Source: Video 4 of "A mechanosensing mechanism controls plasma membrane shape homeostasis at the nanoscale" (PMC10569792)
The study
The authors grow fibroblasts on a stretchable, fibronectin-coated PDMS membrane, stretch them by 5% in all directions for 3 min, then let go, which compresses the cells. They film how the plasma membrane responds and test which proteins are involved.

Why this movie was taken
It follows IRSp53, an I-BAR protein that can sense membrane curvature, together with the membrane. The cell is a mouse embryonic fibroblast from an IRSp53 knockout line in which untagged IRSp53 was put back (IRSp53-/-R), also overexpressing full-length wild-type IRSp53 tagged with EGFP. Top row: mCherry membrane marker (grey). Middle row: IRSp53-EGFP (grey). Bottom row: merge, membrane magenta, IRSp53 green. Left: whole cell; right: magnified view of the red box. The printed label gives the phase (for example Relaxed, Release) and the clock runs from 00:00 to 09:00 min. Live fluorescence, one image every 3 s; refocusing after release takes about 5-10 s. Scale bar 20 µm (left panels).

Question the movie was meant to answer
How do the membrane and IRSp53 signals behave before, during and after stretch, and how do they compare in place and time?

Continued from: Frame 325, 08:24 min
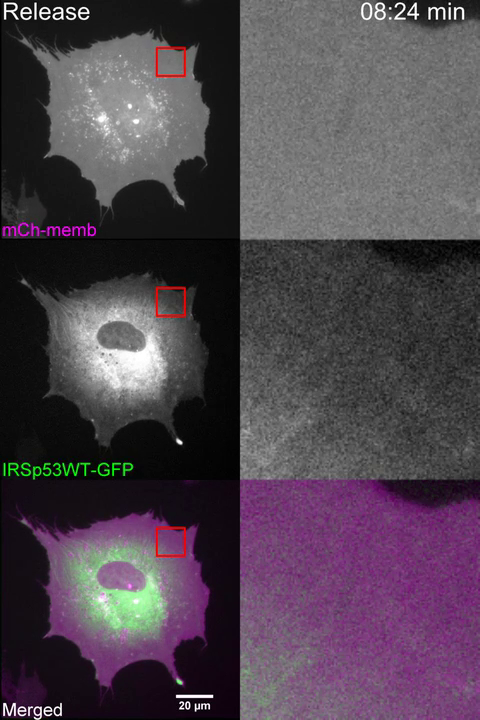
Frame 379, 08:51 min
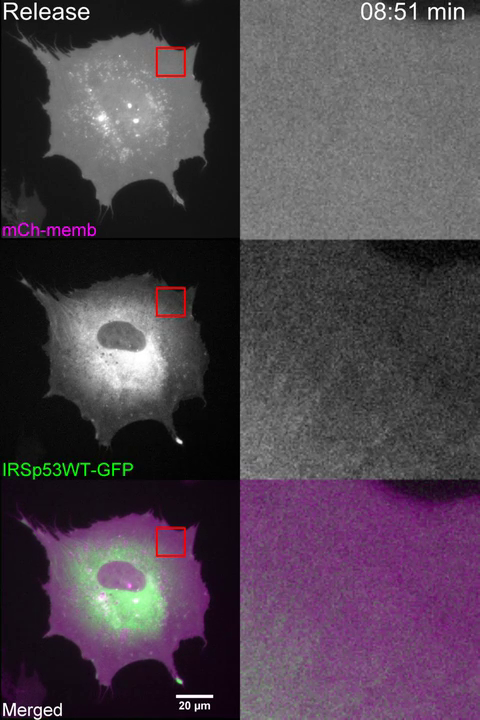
The compressed fibroblast has settled into a smooth state almost three minutes after release, with no further folding or IRSp53 clustering in the magnified region. The short streak there fades over about 10 s in both channels and does not return, so it was a real but passing relief of the membrane rather than a lasting structure. The IRSp53 striations toward the thick cell centre also blur into the diffuse cytosolic gradient, so they give no firm evidence of binding along actin bundles.

The cell margin and internal mCherry puncta soften slightly, so a small focus drift could hide weak structures, but not folds like those at 06:00. Attachments hold. The margin keeps the ground it gained in the concave bay, about 2-3 µm beyond its position at release, so the surplus membrane has been taken back while the cell spread slightly at its free edges rather than retracting. IRSp53 stays bright at the distant protrusion tip, at about the same level relative to nearby cytoplasm as before stretch. This fits transient binding at short-lived folds and longer retention where curvature and probably actin persist.

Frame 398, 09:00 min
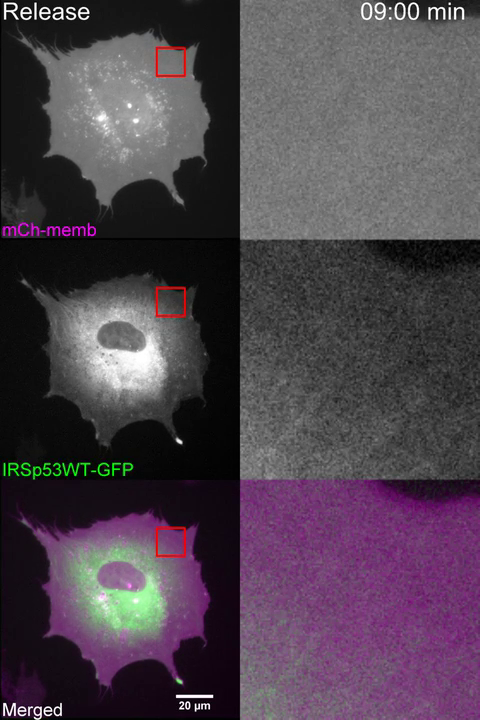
The compressed fibroblast does not visibly change over these last 9 s. In the magnified region the membrane stays smooth and IRSp53 stays diffuse, graded toward the thick cell centre. The faint texture in the IRSp53 signal shifts from frame to frame and is only noise. Outline and attachments hold, and IRSp53 remains bright at the distant protrusion tip.

This stable end point suggests that the surplus surface has been taken back. The cell's projected outline is about 3% larger than just after release and close to its resting size, because its free margins spread while its interior stayed compressed. Tension is not measured. Across the movie, IRSp53 gathers at only some release-induced folds, sometimes after the fold is visible, and on average leaves later than the excess membrane. That fits reversible I-BAR binding to curved membrane, probably linked to actin remodelling. Co-localisation alone cannot show whether IRSp53 drives the flattening; cells lacking it, or with a mutated I-BAR or SH3 domain, would test that.

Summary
A well-spread fibroblast stores surplus plasma membrane as small folds when compressed, then takes it back and spreads again. At 00:00 its membrane is nearly smooth and IRSp53 mostly diffuse, with scattered small peripheral puncta that have no membrane partner. Under stretch (03:00, 04:00) interior area grows about 5%, slack projections straighten, and the IRSp53 puncta are no longer visible. At 06:00, just after release, mCherry-positive folds cover the cell and its edges, about twenty in the magnified region. IRSp53 marks four clearly, probably through I-BAR binding to curved membrane. Fold membrane falls steadily, halving by about 06:27 and mostly gone by 07:06; IRSp53 at the same sites holds until about 06:45, then declines. One deformation that forms about 12 s after release keeps IRSp53 longest, with a brief revival near 07:51-07:57, and disperses by about 08:15. From about 06:40 the free margins advance, regaining the resting outline. At 09:00 the magnified sheet is smooth. Actin and tension are not imaged.

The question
The movie answers this partly. Release-type membrane folds are essentially absent before and during stretch (00:00 to 04:00), appear after release (06:00) and resolve by 09:00. IRSp53 has resting puncta, but not at folds. In place, the clear IRSp53 spots match membrane folds, with a small channel offset, while many folds lack detectable IRSp53 (06:00, 06:12). In time, the order of first arrival is unresolved, because the first spots are already paired at 06:00. A new deformation gains both signals within seconds (06:12 to 06:18), and one edge fold gains IRSp53 late (06:27). Averaged over folds, membrane declines first and IRSp53 later. That later decline is not specific to wild type: in the paper's single SH3-mutant cell (W413G), EGFP also gathers at folds and outlasts membrane. This single cell does not show that IRSp53 causes flattening.

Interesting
1. Folds differ in IRSp53: large edge folds start with little or none, and one gains it late, while similarly bright interior folds have it at once. Curvature, lipids or fold direction could decide this. I am fairly confident of the difference, not its cause. Electron microscopy correlated with fluorescence, plus a PI(4,5)P2 sensor and I-BAR mutants, would test it.

2. IRSp53 stays while fold membrane halves, so its density per fold probably rises as folds shrink. At the late-forming deformation, its revival even slightly precedes that of the membrane. It might organise local actin there, or follow curvature that mCherry cannot reveal. Confidence is moderate for the lag, low for a cause. Folds last longer in the paper's W413G cell, but that is one cell. Imaging actin with IRSp53, with SH3 mutants or Arp2/3 inhibition, in many cells would test this.

3. The margin advances 2-3 µm into a concave bay between attachments as the folds disappear, while the interior does not expand. Recovered membrane may feed this spreading. Confidence is high for the advance, low for the link. Tracking tension and edge actin, with protrusion blocked, would help.

